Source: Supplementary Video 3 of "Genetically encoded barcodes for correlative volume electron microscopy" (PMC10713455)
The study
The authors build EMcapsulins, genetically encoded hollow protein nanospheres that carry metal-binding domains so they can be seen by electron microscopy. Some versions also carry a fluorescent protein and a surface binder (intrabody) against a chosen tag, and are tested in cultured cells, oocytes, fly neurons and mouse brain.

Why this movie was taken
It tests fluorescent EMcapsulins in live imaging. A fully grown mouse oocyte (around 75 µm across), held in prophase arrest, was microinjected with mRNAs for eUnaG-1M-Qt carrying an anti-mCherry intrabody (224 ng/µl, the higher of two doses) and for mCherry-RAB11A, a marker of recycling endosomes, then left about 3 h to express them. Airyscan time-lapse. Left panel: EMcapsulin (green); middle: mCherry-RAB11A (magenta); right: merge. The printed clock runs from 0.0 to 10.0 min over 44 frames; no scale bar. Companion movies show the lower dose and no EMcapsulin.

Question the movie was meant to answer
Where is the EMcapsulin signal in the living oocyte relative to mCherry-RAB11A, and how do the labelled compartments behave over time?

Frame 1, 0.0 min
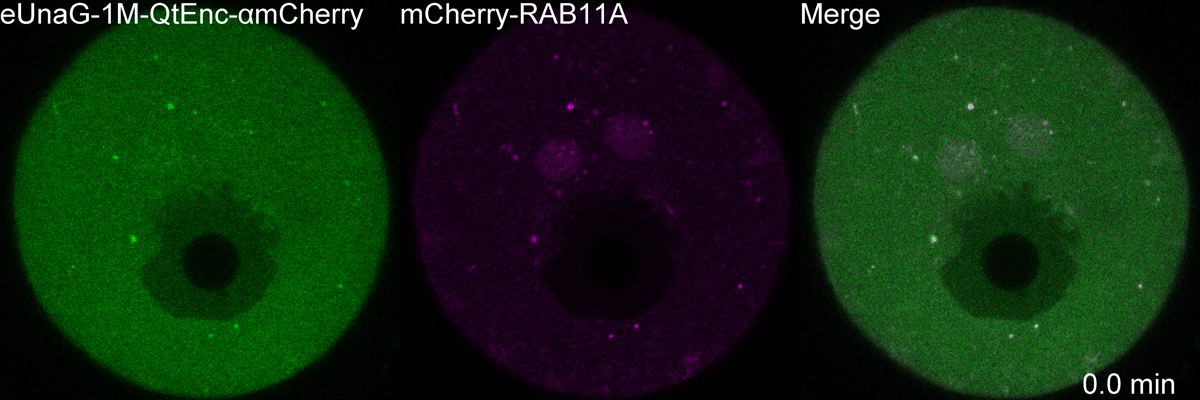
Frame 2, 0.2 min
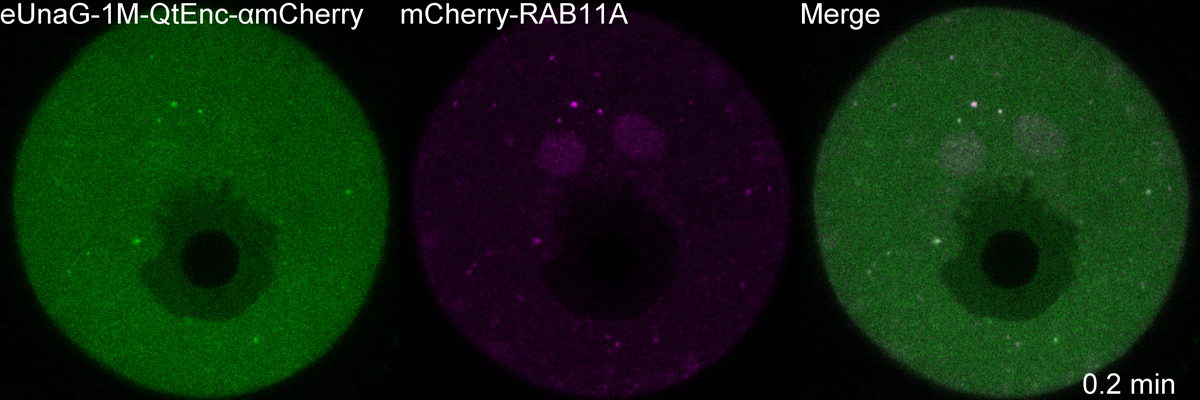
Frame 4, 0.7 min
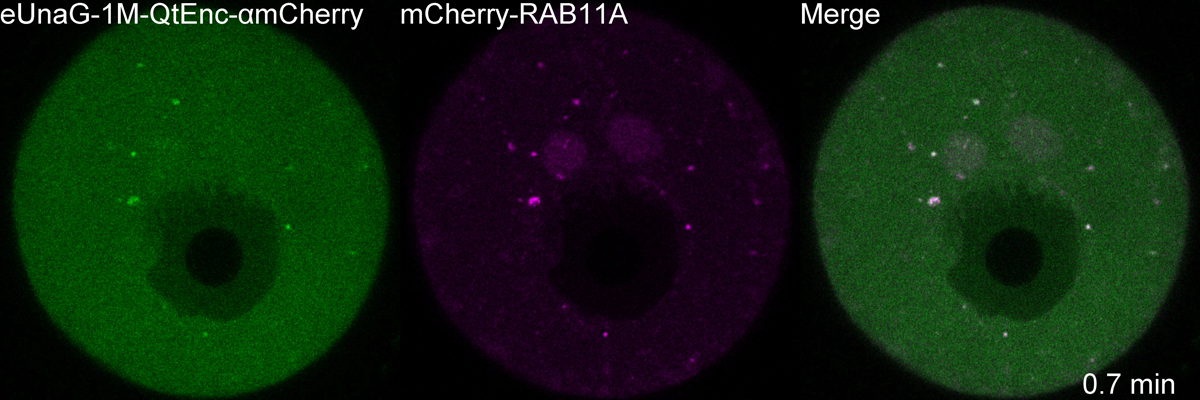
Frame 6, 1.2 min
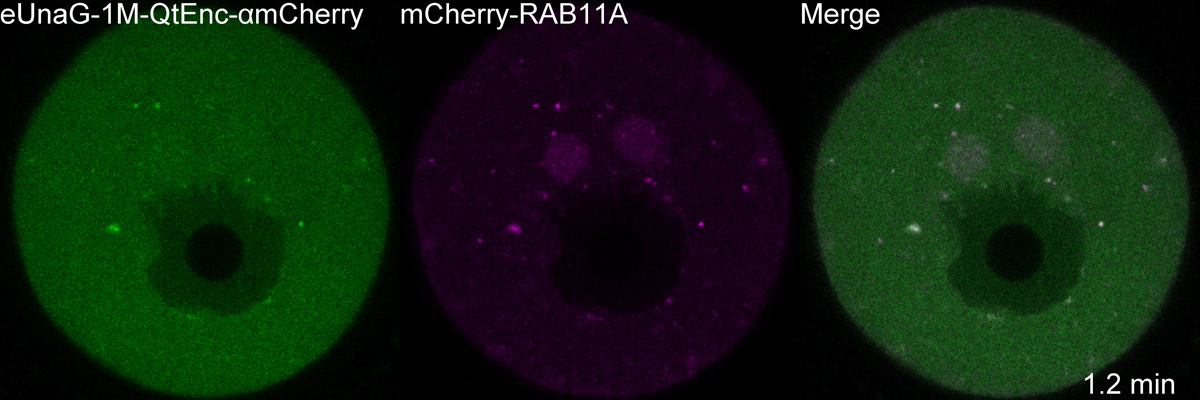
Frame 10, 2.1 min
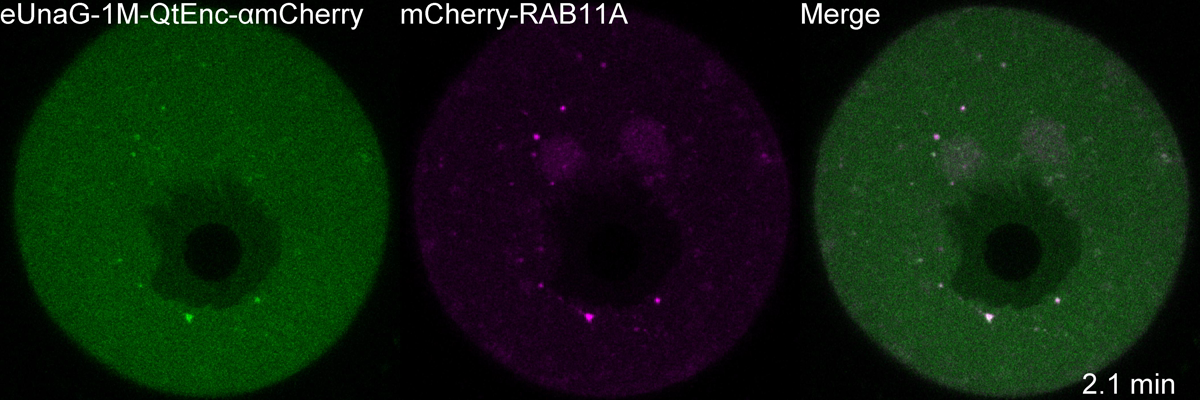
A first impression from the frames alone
RAB11A sits in two classes of compartment, and the large zones take up little EMcapsulin. Seen in frames: two grainy, rounded zones roughly 9 µm across stay near the nucleus throughout. They are clear in the RAB11A channel but almost invisible in the EMcapsulin channel, while most small bright puncta show both. Established: the binder recognises mCherry, and an encapsulin shell of tens of nm is far larger than a free nanobody. Inference: the zones may be a dense vesicle matrix that large particles penetrate poorly, may hold mCherry enclosed away from the cytosol (for example in degradative compartments), or may be saturated slowly. If size exclusion is the cause, EMcapsulins could report mesh size inside living membrane assemblies, and would also under-report targets there in electron microscopy.

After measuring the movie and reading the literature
Large RAB11A zones look poorly labelled by EMcapsulin
In one mouse oocyte, two of two large RAB11A-rich zones gained less than half as much EMcapsulin signal per unit of RAB11A as small spots did, in all 44 frames, but membranes displacing about 14% of the bright cytosol would be enough to cause this, so exclusion of the particles is untested.

What could not be tested comes first: no inert cytosolic marker, free nanobody, organelle stain or EM of a zone is available, so the cause of this pattern is not shown.

What is seen: two rounded RAB11A zones, about 9.6 µm across if the oocyte is 75 µm, sit beside the nucleus in all 44 frames of one oocyte. They hold 1.85-2.0 times the surrounding mCherry but only 1.06-1.09 times the surrounding green. That green is weak yet real: above the ring in every frame, against 1.006 in shifted masks. Green gained per red gained is 0.245 and 0.197, against 0.547 for puncta and 0.529 for puncta of matched brightness. Both zones fall below puncta in 44 of 44 frames. Ring distance does not matter, there is no trend over ten minutes, and clusters without EMcapsulin pool to 0.016-0.033. A cruder estimator gives 0.19 and 0.14, so the exact size depends on method.

It partly repeats. In the lower-dose oocyte, 18 of 20 clusters chosen by mCherry alone fall below its puncta. All 14 rim clusters do, pooled 0.158; the six interior ones pool to 0.341, near the punctum value of 0.356. This corrected a hand-picked set that looked closer to par.

Why is inferred. Zones ride on a bright pool of unbound green, and membranes displace it. An extra 11-17% displacement makes zones and puncta equal, which a dense vesicle cluster could easily supply. Grain inside the zones carries 0.38-0.46 green per red, near 0.515 for puncta, at 2 px; at 1 px it reads only 0.21-0.23 against 0.45, which speaks against equal binding unless noise is to blame. Strong nucleoplasmic green (39 of about 62 units, nucleolus 7.5) suggests that part of the green is smaller than a capsid, although gels of a related eUnaG variant from HEK cells show a defined high-mass band.

The paper's Supplementary Fig. 4 shows a similar zone in a second high-dose oocyte and round clusters without EMcapsulin. The passages read do not discuss them. Nearest known structures are ELYSAs, which rarely pass 5 µm at this stage.

Verdict: observation confirmed for 2 of 2 zones in one oocyte, partly repeated in a second. Displacement about 50%, size exclusion 20%, unreachable mCherry 20%. Weak fluorescence contrast over a bright background should not be read as poor labelling without a cytosol correction.

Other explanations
1. Mesh excludes capsids by size (about 20%). For: stable deficit at matched brightness (2/2 zones), and rim clusters 14/14 below puncta in Video 2. Against: green is still enriched in both zones and not lower in the core (0.252, 0.199); 2 of 6 interior clusters in Video 2 exceed puncta (0.46, 0.70). Green may not be a pure capsid signal: 39 units in the nucleoplasm against about 62 in cytoplasm and 7.5 in the nucleolus suggest small nuclear-permeable eUnaG species (inference). Against that inference: eUnaG-1M-Qt runs as a defined fluorescent high-mass band in HEK lysate, though that is another cell and the FLAG version.
2. mCherry the binder cannot reach, such as in lumens of degradative compartments (about 20%). For: mCherry resists lysosomal degradation (established) and clusters vary widely (0.085-0.70 interior). Against: in-zone grain carries some green. No marker to test it.
3. Slow saturation or limited EMcapsulin (about 5%). Against: no trend over 10 min, abundant free green. Hours not tested.
4. Scaling, bleed-through, haze, autofluorescence (about 5%). Against: matched puncta, no-EMcapsulin clusters pooled 0.016-0.033, random zone-sized masks SD 0.67 green units.

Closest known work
NEAREST OPENED: PMC11913445 (ELYSA, eLife 2025; opened in passages). Same: large spherical endosomal vesicle clusters in mouse oocytes, medial in GV oocytes. Differs: LAMP1/RAB5/RAB7/LC3 markers, no RAB11A passage found, >5 µm rare in GV, no probe-access test. Left as new: only the lower apparent EMcapsulin gain per RAB11A in such clusters.
PMC13373198 (ELVAs, EMBO J 2026; opened in passages). Same: membraneless RUFY1-held assemblies; cites an actin/RAB11A axis for moving them to the cortex. Differs: no nanoparticle labelling. The original ELVA paper it cites (Zaffagnini 2024) was not found by my searches and not opened.
PMC12009431 (TFG condensates; opened in passages). Same idea of a sieving compartment (cutoff near 250 kDa, ribosomes excluded). Differs: <500 nm ER-Golgi interface and in vitro condensates.
PMC10703698 (GEM2 tags; opened in passages). Same: 25 nm encapsulin recruited to a tag, with unbound background noted. Differs: no exclusion from vesicle clusters in passages read.
PMC11628805 and PMC11245105: openings seen only, not opened.

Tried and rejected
Bleed-through, autofluorescence, gamma, saturation, ring choice, edge dilution and 10-min filling were each measured and cannot make the difference. A faint dark green spot gave no exclusion signal (green 0.992, red 0.986). Lag-3 texture slopes (0.75-1.27, wide intervals) are unusable. My first Video 2 set was five hand-picked clusters (0.26-0.56) and overstated uptake; I replaced it with red-only selection, which showed 18 of 20 below puncta. Rim rings were matched for depth because green falls off at the rim; some rim bias may remain.

